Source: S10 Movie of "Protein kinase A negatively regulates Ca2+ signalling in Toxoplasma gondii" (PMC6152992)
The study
The authors ask what the parasite kinase PKAc1 (a cAMP-dependent protein kinase catalytic subunit) does around host cell invasion, using tachyzoites in which PKAc1 can be depleted by adding anhydrotetracycline (ATc). They film parasites with cultured host cells.

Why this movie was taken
The tachyzoites carry the conditional PKAc1 construct and also lack PLP-1, a pore-forming protein used in exit from host cells. No ATc was added, so PKAc1 is still expressed; this is the untreated comparison for the ATc-treated line. Parasites express GCaMP6 (green, brighter when cytosolic calcium rises) and mCherry (red, the reference for the green/red ratio), overlaid on transmitted light in a single panel. Host cells are human foreskin fibroblasts or mouse embryonic fibroblasts; which is not stated for this movie. Confocal, typically five z-planes, about 1.3 s per frame. The printed clock runs from -136.990 to 462.840 s; in the paper, zero is the beginning of invasion by the tracked parasite. The scale bar length is not given.

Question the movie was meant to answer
How does the calcium signal of a tachyzoite behave over time before, during and after it enters a host cell, and what do the parasite and host cell do?

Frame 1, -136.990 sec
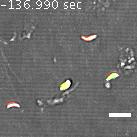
Four Toxoplasma tachyzoites lie among thin, spread fibroblasts whose margins barely show in transmitted light. None is visibly inside a vacuole, and with 137 s left before the tracked parasite begins to invade, they are probably extracellular, resting on or beside host cells.

From other work, a tachyzoite releases stored calcium into its cytosol, and calcium-dependent kinases then drive secretion of micronemal adhesins and actin-myosin gliding. It enters apical end first through a tight moving junction, usually within tens of seconds, wrapping itself in host membrane that becomes the parasitophorous vacuole. Once inside, it has to stop behaving like an invader. The experiment asks how calcium behaves across that switch with PKAc1 present; lacking PLP-1, these parasites should also be poor at breaking back out.

The parasites are not in the same calcium state now. The two nearer the middle and right show strong GCaMP6 relative to mCherry, consistent with raised cytosolic calcium, whereas the upper one and the one at far left are dominated by mCherry, suggesting lower calcium. Bright transmitted light through the bodies makes this comparison only qualitative. Three have the crescent shape of an intact tachyzoite; the central one looks more oval, perhaps tilted. A single frame cannot show who is gliding or which will invade.

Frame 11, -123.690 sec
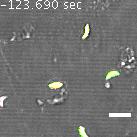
The tachyzoites are now clearly motile, supporting the earlier guess that they are extracellular, and calcium and movement do not line up simply. The upper parasite pivots through roughly a right angle with little net travel while its GCaMP6 gains on mCherry, most clearly in the last few seconds, suggesting a rise in cytosolic calcium. The far-left parasite moves along a curved path to the field edge while still mCherry-dominated, so strong GCaMP6 signal is not needed for every movement.

The central parasite holds still for several seconds, then abruptly tips, looks three-cornered and settles in a new orientation, probably through actin-myosin force on a changed attachment. The thin strand beside it bends at the same time, perhaps pulled by adhesion. A fifth, GCaMP6-bright tachyzoite enters from below, covering nearly a body length in about 4 s, a plausible gliding speed. The right-hand parasite stays put despite high GCaMP6. None is visibly penetrating a host cell.

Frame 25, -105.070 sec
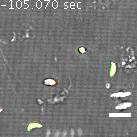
The tachyzoites now show several kinds of movement, with calcium high in the most active ones. The lower GCaMP6-bright parasite travels about three body lengths in 19 s along a shallow arc, its concave side facing inward, as in circular gliding, which myosin drives by pulling surface adhesins rearward. The upper parasite keeps its raised GCaMP6 signal for several seconds, slides about one body length, swings obliquely, then looks small and round. It has probably reared upright and is seen end-on, a posture associated with twirling; invasion is less likely this far before time zero.

The right-hand parasite, previously stationary despite high GCaMP6, swings to nearly upright in the field around its lower end, as if anchored there. The central parasite instead rocks and drifts away from the strand as its GCaMP6 fades relative to mCherry, suggesting falling calcium, although tilt also alters the overlay. Two more parasite-sized bodies sweep in side by side at lower right, too fast to be drawn cleanly and without visible fluorescence. They are probably two tachyzoites carried in by the medium, still above the imaged planes.

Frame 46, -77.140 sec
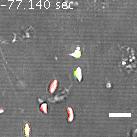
The lower tachyzoite, which had been circling with high calcium, probably invades a host cell in this interval. Its glide slows as its front reaches the field edge at about -102 s, and the leading end is drawn into a narrow neck from about -97 to -89 s. Its trailing end is pulled forward by nearly a body length as the crescent straightens, and by -86 s it lies straight and slender and stays put. That sequence fits passage through a moving junction, where the body is typically constricted (PMC6893294), although the edge cuts off part of the front. GCaMP6 stays dominant throughout, with only a hint of mCherry gaining by -78 s.

The two newcomers slow and pivot beside the other parasites, probably settling from the medium, with mCherry appearing as they enter the imaged planes. Their weak GCaMP6 suggests low calcium, like the central parasite, which rocks near the strand with little net travel.

The right-hand parasite breaks from its anchorage and moves about two and a half body lengths toward the upper one, GCaMP6 still strong. It goes largely sideways, in steps, so drift may contribute as well as gliding. The upper parasite stays put while its tip swings, supporting basal attachment and twirling.

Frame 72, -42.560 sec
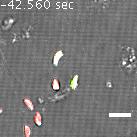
The lower tachyzoite, which probably entered its host some 20 s earlier, now shuts its calcium signal down: GCaMP6 still predominates at about -76 s, mCherry takes over by -70 s, and the change is complete by about -65 s. The body stays straight and motionless afterwards and its bright refractile core begins to dim, as expected inside host cytoplasm. Calcium is probably being pumped back into stores or out of the cell, which would end adhesin secretion and motor drive once entry is over.

The right-hand parasite keeps strong GCaMP6 and pivots repeatedly, settling toward the end of the strand as if probing from a small attachment. The upper parasite twirls until about -60 s, then lies down as a crescent and travels just over a body length, consistent with a switch to gliding. Its mCherry gains slightly, so calcium may be easing.

The two low-calcium newcomers travel the same way as an unlabelled floating body, and meet briefly; this favours drift over gliding, though the upper parasite's travel may include some too. I see no other parasite invading.

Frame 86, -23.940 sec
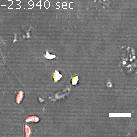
The central parasite leaves its low-calcium state: GCaMP6 begins gaining on mCherry within about 3 s and, after a brief dip, clearly predominates by about -27 s. Its slow rocking becomes repeated swinging around a small loop, unlike the steady drift of a floating body. Calcium release from internal stores probably boosts adhesin secretion and gliding force, but changing tilt could affect the apparent ratio, and this timing cannot establish cause.

The upper parasite regains a GCaMP6 tint as it pivots, weakening my suggestion that its calcium was easing. It then foreshortens sharply, probably rearing, and reappears as a small crescent about half a body length away. The right-hand parasite swings at the strand's end and looks compact, still GCaMP6-bright, perhaps upright on one pole.

The mCherry-dominated group remains low in calcium. One newcomer drifts away, while the other turns and stops against the lower parasite. None is visibly constricted by a moving junction, so I see no penetration yet.

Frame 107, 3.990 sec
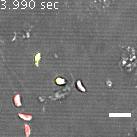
The upper tachyzoite is now the best candidate for the tracked invader, and its calcium appears high as time zero arrives. GCaMP6 gains clearly on mCherry from about -23 s while the parasite thrashes too fast to be captured as one clean outline, its free end sweeping about a fixed one, consistent with twirling. By about -9 s it lies flat as a crescent, then advances roughly two-thirds of a body length along a curve, with GCaMP6 still strong. This order fits calcium-driven adhesin secretion followed by gliding onto a host surface. From about -1 s a small bead projects from its leading end. By 4 s the bead has grown and is set off by a narrowing, probably the apical end pushing through a moving junction, though tilt could mimic this. The host cell shows no visible response.

The central parasite keeps rocking with raised GCaMP6. The right-hand one swings off the strand's end and loses most of its GCaMP6 tint, so its calcium may be falling, but bright transmitted light obscures the ratio. The mCherry-dominated group stays low in calcium, with one member reorienting.

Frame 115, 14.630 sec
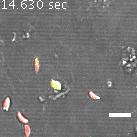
The upper tachyzoite now appears to enter the host cell, and its calcium falls as entry finishes. The narrowing near its leading tip sits farther back by 5 s, as expected when a parasite passes through a fixed moving junction, which supports the earlier suspicion of penetration. By about 9 s the constriction is gone and the body is straight and slender, having advanced a further third or so of its length. Its bright refractile core then starts to fade, consistent with lying inside host cytoplasm, probably in a new vacuole.

GCaMP6 dominance eases a little as the body passes through, then gives way steeply to mCherry between about 11 and 14 s. Calcium is probably being pumped back into stores or out of the cell as the motility programme shuts down. The lower parasite likewise lost its signal around the end of its own probable entry, so this looks like a repeated sequence. PKAc1 could contribute, but only the ATc comparison can test that.

The central parasite, still outside, keeps high GCaMP6 while swinging and rearing, so the fall is not field-wide. The right-hand one moves off increasingly mCherry-tinted, supporting its suspected calcium decline. The host shows no visible response.

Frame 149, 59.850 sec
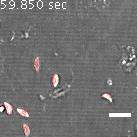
The invaded tachyzoite has settled into a low-calcium, non-motile state inside the host. Its GCaMP6 is lost relative to mCherry by about 22 s and does not return, while the body stays straight and pale at the spot where it entered, supporting an intracellular position. Holding calcium low probably keeps adhesin secretion and motor activity off. PKAc1 is present and may help, but this movie alone cannot show that.

The central parasite qualifies the earlier contrast: its calcium also appears to fall, without visible entry. GCaMP6 weakens by 22 s, persists faintly to about 37 s, then yields to mCherry by 60 s. It still pivots, looks round at 45-52 s as if upright, then lies down, still refractile. Extracellular parasites can therefore lower calcium too, so decline alone does not identify invasion; the invader's fall was simply faster.

The mCherry-dominated right-hand parasite turns and shifts farther away, perhaps drifting, while two at lower left reorient with little travel. The host shows no visible response.

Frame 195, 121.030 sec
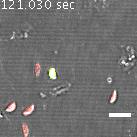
The central tachyzoite, still outside the host, launches a second calcium rise while the invaded one stays low, so its earlier decline was a pause rather than a shutdown. It keeps its mCherry tint until about 109 s, through a turn to nearly sideways at 101-107 s, then switches to GCaMP6 dominance within about 4 s, by 114 s. Such a fast flip fits a burst of calcium release from refilled stores, re-arming adhesin secretion and motility, and after it the parasite looks short and thick, perhaps rearing. Nothing yet shows penetration.

The invaded parasite remains mCherry-dominated but, from about 80-90 s, slides along its own length, leading end first, by about a third of a body length, while nearby host features creep slowly the opposite way. The slide is roughly thirty times slower than the circling glider and has no pivoting, so ordinary gliding is unlikely. Transport of the vacuole by the host cytoskeleton is probable, although it moves against the visible surface drift and slow residual motility remains possible.

The lower-left and right-hand parasites reorient without regaining GCaMP6, so turning alone does not report a calcium rise; some of it is probably passive.

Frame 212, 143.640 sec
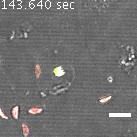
The central tachyzoite keeps its calcium high and stays highly motile outside the host, so this second rise is sustained, not a brief spike. GCaMP6 dominates throughout while the body looks pointed, then compact and round at 129-132 s, then elongated again. By 144 s it is moving fast enough to leave a torn outline. It gains only about half a body length, which fits rearing and twirling around a basal attachment, with motor force spent on turning; no constriction shows penetration.

The invaded parasite stays mCherry-dominated and straight and keeps sliding lengthwise at nearly the same slow pace, covering about another tenth of a body length. Its browner tint at the end has come and gone, so I do not read it as renewed calcium release.

The lowest parasite, the former glider, is similarly pale and stationary while its refractile neighbours turn, which supports the reading that it has been intracellular since before time zero. The right-hand parasite swings and shifts without a convincing calcium rise, perhaps passively.

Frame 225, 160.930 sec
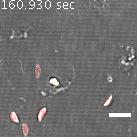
The central tachyzoite turns its sustained calcium activity into travel, though still outside the host. It thrashes in place until about 149 s, then moves roughly two-thirds of a body length to the looped strand, its body going from compact to upright to curved and compact again. This could be twirling giving way to gliding, with myosin pulling on newly secreted adhesins, though tumbling after partial detachment is possible. Its GCaMP6 tint pales from about 156 s and is nearly gone at 161 s, hinting that calcium is easing, but the parasite's strong refraction could hide it. It stays refractile and unconstricted, so contact with the strand is not evidence of entry.

The invaded parasite holds its place, mCherry-dominated, its slide now over. The lowest one is just as pale and still while its refractile neighbours turn or leave the field, which modestly strengthens the idea that it too is intracellular. Those neighbours and the right-hand parasite reorient without regaining GCaMP6.

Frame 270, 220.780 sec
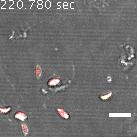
The central tachyzoite ends its second calcium rise without entering the host. By about 166 s mCherry again tints it, and it dominates by 174 s, supporting the suspected easing at 161 s as a real decline. The parasite stands nearly upright, tips over by 181 s, and from about 190 s lies almost still beside the strand. Calcium is probably being returned to stores or pumped out, removing drive from secretion and the motor. It remains refractile and unconstricted, so it seems to cycle between active and quiet states outside the host.

The invaded parasite holds its place, its low-calcium state showing no sustained reversal; its tint only flickers. The lowest one also stays fixed while a refractile neighbour swings against it, further supporting an intracellular position.

Another neighbour pivots and moves just over a body length without GCaMP6 dominance, as a newcomer enters travelling the same way, which favours drift. The right-hand parasite turns and looks slightly less mCherry-tinted, too weakly to call a calcium rise.

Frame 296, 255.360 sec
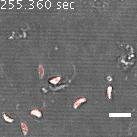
The invaded tachyzoite stays in its low-calcium state but is again being displaced inside the host, now at right angles to its earlier lengthwise slide. It creeps steadily sideways by about a fifth of its length, still straight, pale and mCherry-dominated, while the nearby strand does not share that movement. Gliding drives a tachyzoite along its long axis, so this sideways creep, without pivoting or a GCaMP6 rise, fits slow carriage of the vacuole by the host cytoplasm better than parasite motility.

The lowest parasite also stays in place as its refractile neighbour separates and moves about a body length away, further supporting an intracellular position. That neighbour and another mCherry-dominated one travel broadly the same way. The second covers nearly one and a half lengths while turning upright and partly back, so weakly attached cells drifting and tumbling is the best reading, though some gliding is possible.

The central parasite only rocks beside the strand, with no third calcium rise or entry. The right-hand one turns steadily with little travel and no convincing GCaMP6 gain.

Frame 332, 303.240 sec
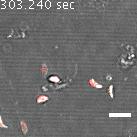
The invaded tachyzoite stays in its low-calcium state, with mCherry dominant apart from brief brownish flickers, while the host probably keeps carrying its vacuole. It has crept about another fifth of a body length toward the central parasite. By 303 s it looks shorter and grainier, perhaps tilting. The lowest parasite remains pale and fixed, as expected if it is intracellular.

The central parasite tips to a new angle between 279 and 287 s and loses most of its mCherry tint. Tint loss also preceded its second calcium rise, but GCaMP6 has not become dominant and stronger refraction could explain the change. The right-hand parasite swings back and forth and gains a faint yellowish edge, at most a weak GCaMP6 increase.

One mCherry-dominated parasite travels over a body length, then stops by about 279 s and turns in place, its broken outline at 303 s showing rapid motion. The leftmost one rears, then shifts abruptly to the field edge, away from the others' drift, so passive flow may not explain every movement. I see no new entry.

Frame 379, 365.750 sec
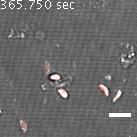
The invaded tachyzoite stays in its low-calcium state six minutes after entry, straight, pale and mCherry-dominated. The short, grainy look at 303 s was transient, since it is slender again by 314 s. It creeps about another fifth of a body length until its end lies next to the central parasite, fitting continued carriage of its vacuole by the host. The lowest one stays fixed.

The central parasite rests beside the strand for the full minute without a GCaMP6 rise, so its earlier tint loss did not herald a third rise and was probably refraction.

The lower-left parasite turns through more than a right angle and covers about one and a half lengths, fastest in the last 10 s, ending near the strand without GCaMP6 dominance. The two at right turn and shift the same way in steps. An out-of-focus floating body also travels that way, so flow probably carries these weakly attached parasites, though some gliding is possible. I see no new entry.

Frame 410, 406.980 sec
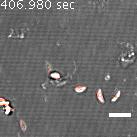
The invaded tachyzoite stays in its low-calcium state nearly seven minutes after entry, straight, pale and mCherry-tinted beside the central parasite. In the last frame it looks thinner with a faint yellowish edge; a tilt or focus change could produce that, so I do not call it a calcium rise. The lowest parasite also keeps its place, and the central one rests without a third GCaMP6 rise.

The parasite that had reached the strand turns upright, rocks, then lies across its path, having moved about one and a third body lengths with mCherry still dominant. The out-of-focus floating body covers a similar distance sideways, so drift with tumbling remains likeliest. The nearer right-hand parasite swings through several orientations with little net travel, perhaps still tethered. The far-right one keeps a pale yellow tint, no stronger than over the previous minutes, so its calcium is not visibly changing.

A refractile clump, probably several tachyzoites stuck together, slides in from the left and slows, suggesting passive transport and settling. Its mixed GCaMP6 and mCherry signal is too obscured to read calcium. I see no new entry.

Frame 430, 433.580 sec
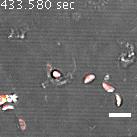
The invaded tachyzoite stays in its low-calcium state more than seven minutes after entry: the yellowish edge at 407 s is gone by 411 s, and mCherry dominates again, so that was not renewed calcium release. The lowest parasite also stays pale and fixed. The central one shortens and rounds, probably tipping onto one pole, without a third GCaMP6 rise.

The far-right parasite swings to nearly upright by 430 s, but its pale yellow tint is no stronger than over the previous two minutes, so the turn comes without a visible calcium rise. Its mCherry has faded slowly, as it has in both parasites read as intracellular, and bleaching of the reference can leave such a tint with calcium unchanged.

Its neighbour and the parasite near the strand each travel about a body length the same way as a floating body, favouring drift. The left clump rearranges into separable tachyzoites, supporting its identity; one has a torn outline at 434 s, suggesting rapid, perhaps active, movement. I see no new entry.

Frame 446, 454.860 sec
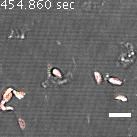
The parasites in the left-hand clump are moving actively while joined by one end. One swings its free end through more than a right angle, from pointing toward the central parasite to hooking downward by 448 s, and then moves fast enough to leave torn outlines. Motor force probably turns it about the shared attachment. The joined ends could reflect siblings still linked at their posterior poles, but simple sticking is possible. Its yellowish tint at 440-444 s hints at a short calcium rise, but it turns pink by 448 s as the parasite reorients, so refraction may contribute.

The far-right parasite swings to nearly horizontal with little travel, its pale tint unchanged, so I read no calcium rise with the turn. The other two at right turn and shift without GCaMP6 dominance.

The invaded parasite stays in place. Its greenish speckles at 455 s are too brief to call renewed calcium release after earlier flickers reversed. The lowest parasite remains fixed and the central one refractile, with no new entry visible.

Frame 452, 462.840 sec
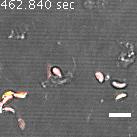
The clumped tachyzoites stay active to the end, and the link between their movement and calcium grows firmer. The free-ended one hooks downward by 457 s, then swings outward within the last 3 s, its outline torn by speed while its other end stays joined. A yellow-orange tint spreads through it and its partner from about 459 s and lasts through that swing, suggesting a modest calcium rise, though overlapping bodies blur the ratio.

The invaded parasite loses its greenish speckles by 456 s and ends mCherry-dominated and in place, so they were not renewed calcium release. Across the movie its calcium was high on entry, fell as entry finished and showed no sustained recovery over more than seven minutes, with no visible exit. That fits a lasting switch to a quiet intracellular state; whether PKAc1 enforces it needs the ATc-treated comparison.

The far-right parasite keeps a pale yellow tint as it tips the other way; its neighbour shifts by about half a body length, probably drifting. The central parasite remains outside, with no new entry.

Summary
Toxoplasma tachyzoites raise cytosolic calcium to drive adhesin secretion and actin-myosin motility; from other work, an invader must switch this programme off once inside. Before entry, GCaMP6-bright parasites circled, pivoted and twirled, while mCherry-dominated ones mostly drifted or sat still. The circling lower parasite probably invaded first: its leading end narrowed at about -97 to -89 s, it lay straight by -86 s, and GCaMP6 gave way to mCherry between -76 and -65 s. From about -23 s the upper, tracked parasite thrashed with strong GCaMP6, lay flat by -9 s and advanced onto a host cell. A bead at its leading end from about -1 s became a probable moving-junction constriction that shifted rearward and was gone by about 9 s. GCaMP6 eased slightly during entry, gave way steeply to mCherry at 11-14 s and was lost by 22 s. Both parasites then stayed pale and low in calcium to 462.8 s without visible exit. The central parasite, always outside, fell to low calcium by 60 s, rose again abruptly at 110-114 s and declined at 161-174 s. Late on, a clump moved actively with a possible modest calcium rise. Host surface features crept steadily from before entry, by about a body length in all, with no change of pace at entry.

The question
The movie answers this well for the tracked parasite and probably for a second one. Calcium is high before entry, falls as entry finishes and shows no sustained recovery for over seven minutes; brief tint flickers reversed. The key frames are -23 to 4 s (activation and approach), -1 to 9 s (entry), 11-22 s (decline), and 143.6, 303.2 and 462.8 s (quiet and pale inside), with -102 to -65 s for the earlier invader. Pivoting and gliding stop with the calcium fall, and the host shows no visible reaction. Penetration is inferred from shape and lost refractility, because no host membrane is labelled; for the earlier parasite the field edge also hides part of the front. The overlay gives only a qualitative ratio, especially in bright bodies, and mCherry fades slowly. PKAc1's contribution cannot be judged without the ATc-treated parasites.

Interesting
1. The central parasite cycled between high and low calcium without entering. Calcium decline may therefore be a general reset, with entry making it lasting. I am fairly sure of the cycling, less of its meaning. Test: measure ratios in many extracellular and invading parasites, with and without PKAc1.

2. The invaded parasite moved slowly while calcium stayed low: about half a body length along its own axis, leading end first, from about 80 to 160 s, against the creep of nearby host features, then about two-thirds of a length, mostly sideways, by 366 s. The first phase was some thirty times slower than gliding. Host cytoskeleton may carry the young vacuole; residual motility is an alternative for the first phase. Moderate confidence. Test: label host microtubules and vacuole membrane, then apply nocodazole, or inhibit parasite myosin.

3. Clumped parasites swung vigorously about joined ends at 434-463 s, some with a yellowish tint. They may be unseparated siblings, or contact may trigger calcium release. Low confidence, because overlap and refraction blur the ratio. Test: label posterior poles to look for a residual connection, and compare ratiometric calcium in joined and single parasites.

